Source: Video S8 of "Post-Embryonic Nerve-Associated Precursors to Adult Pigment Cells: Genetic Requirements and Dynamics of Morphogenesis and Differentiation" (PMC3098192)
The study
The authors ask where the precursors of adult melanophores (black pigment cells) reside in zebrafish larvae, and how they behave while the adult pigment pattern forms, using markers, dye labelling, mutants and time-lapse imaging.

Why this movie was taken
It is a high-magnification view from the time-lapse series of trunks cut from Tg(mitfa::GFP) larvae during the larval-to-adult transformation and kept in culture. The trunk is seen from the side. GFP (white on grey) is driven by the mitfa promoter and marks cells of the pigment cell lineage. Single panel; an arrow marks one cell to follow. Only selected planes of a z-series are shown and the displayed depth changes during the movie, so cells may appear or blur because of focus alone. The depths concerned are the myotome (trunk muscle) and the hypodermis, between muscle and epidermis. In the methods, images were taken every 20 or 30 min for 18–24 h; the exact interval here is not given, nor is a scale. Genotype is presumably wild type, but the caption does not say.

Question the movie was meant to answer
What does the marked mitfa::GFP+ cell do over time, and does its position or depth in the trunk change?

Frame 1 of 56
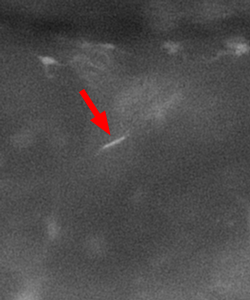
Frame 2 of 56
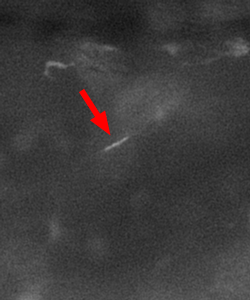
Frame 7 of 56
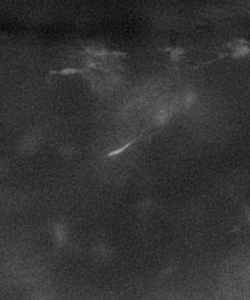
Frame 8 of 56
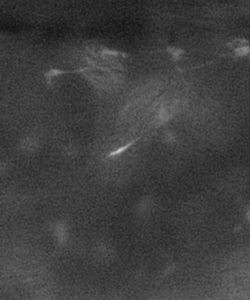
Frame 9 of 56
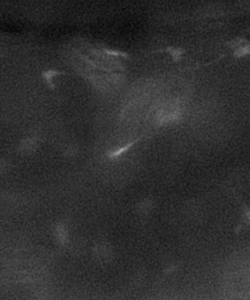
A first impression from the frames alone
A fixed GFP+ patch acts as a junction where several cell paths meet. Hazy signal persists near this site from the start to frame 56. The marked cell's thread aims at it, the follower emerges from it (34-39), a curved process from a margin cell runs toward it (23-27), a hazy arc links it with the round cell, and the bilobed margin cell pours into it, moves beyond and later reverses (45-56). Signal remains after the follower has left. The straight track and the arc meet there at an angle. This could be a branch point of a nerve, vessel or myoseptum, or a small deeper reservoir of precursors. Other work places latent precursors on peripheral nerves, which makes a nerve exit point attractive, but nothing here labels a nerve.

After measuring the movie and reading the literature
Faint fixed spot on pigment cells' muscle-edge route
In one movie a faint fluorescent spot stays at one place on a muscle-block edge while one young pigment cell leaves it and another comes to it in the image and turns back, but two of five claimed paths miss it and nothing shows it is a true junction.

What could not be tested comes first: no full z-stack and no nerve, vessel or septum label exists, so depth, contact and mechanism remain open.

The movie follows one mitfa::GFP+ cell leaving muscle for skin. The first reader saw a hazy spot on the same line and proposed a fixed junction of several cell paths. This is one spot in one movie.

The junction is not supported. Of five claimed links, two bring a cell body to the spot: a follower leaves it (frames 33-38), and a cell from the dorsal margin arrives, stays about eight frames and turns back. One is only a thread aimed at it. Two fail: the curved process and the arc end on another spot about 21 pixels away, itself a cell that later moves off. Visits by bright bodies are ordinary, since 15-24% of visited area has at least two. The arriving cell is sharp beside the haze, which suggests another depth, although sharpness ranges overlap. None of five other movies repeats such a hub.

The spot itself is real. It is followed from frame 1 to 56 and drifts roughly with the tissue, to about a cell diameter. After the follower has left, its peak (28-34) is well above muscle texture (SD 3-4) and it has a thin stem. A brightness edge of the myotome lies within 8 pixels in 18 of 19 sampled frames. Against this, the edge drifts outward, was lost at frame 56, and an inner control step equalled or beat it at two frames. I read the edge as a vertical myoseptum, by inference.

The simplest account is a slow or resident GFP+ cell beside a route used by emerging cells. In Video S7 one of three slanted tracks is shared by two cells, but cross-profiles there are gradual, so S7 does not confirm a septum. Video S5 contains many lasting hazy patches, and its caption warns of xanthophore autofluorescence, so the spot may not be a precursor. Whether follower and remnant are sisters cannot be told.

The source paper already reports emergence along vertical myosepta and draws nerves there, with GFP+ cells on myotome nerves. Its Fig 7D is this movie and shows the spot unremarked; Fig 9 counts sources, not sites. What is left as new is small: one remnant that outlasts one follower, and one returning margin cell. Z-stacks with nerve and septum labels, and photoconversion of the spot, would settle it.

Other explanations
(a) True nerve, vessel or septum junction. For: 2 of 5 links have a body at the spot. Against: 2 of 5 fail, visit count ordinary, 0 of 5 movies repeat it. 0.08.
(b) Margin cell merely overlies the patch. For: sharp cell beside haze, f47-54. Against: sharpness overlaps, its process points at the spot first. 0.5 for that one cell; compatible with the best account.
(c) Division at the patch. For: one peak becomes two, f32-33; patch/ring flux ratio about 2.0 before and 1.4 just after (my arithmetic). Against: remnant resembles the earlier haze, no rounding resolved; the ratio then returns to about 2.2 at f37-44 as the ring dims, so flux cannot decide. 0.15.
(d) Xanthophore autofluorescence. For: the S5 caption says these are large, slow and weakly visible in this channel, and lasting patches are common in S5. Against: small spot with a stem on the migration track. 0.2.
(e) Muscle glow alone. Against: peak 28-34 v SD 3-4. Below 0.05 for the residue; broad haze at f1-15 is partly muscle.

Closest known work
Nearest: PMC3098192 (opened; source). Same movie, route and nerve-associated precursors. Left as new: one lasting remnant after a follower leaves, and one margin cell coming to the same image position and turning back. PMC3098193 (opened passages): asks whether precursors are dispersed or localised with nerves as 'tramways'; no single-site observation. PMC6392274 (opened passages): proposes stem cells near medial vessels and sympathetic ganglia; different place and mutant. PMC10139689 (opened passages): adult regeneration progenitors, different stage. Dooley 2013 and Singh 2016 seen only as citations. PMC4276524 unavailable.

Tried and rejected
Fixed-aperture flux to separate division from overlap: gain flickers and the reference ring changes. Ring as drift marker: good only to about 5-10 px. Phase correlation: dominated by moving cells. Sharpness as depth: ranges overlap. Visit map: no unusual hub, but few cells make it weak. Residue v muscle at f55-56: box contained cells, discarded. S7 peak profiles along three tracks: several peaks per cell, so they do not count cells; the two-cell claim rests on viewing. S7 cross-profiles: gradual only. S5 persistence map: many lasting patches, but it contains autofluorescence, overlaid labels in the early frames and near-identical frames 1-29 (which inflate persistence), so it is a weak control.

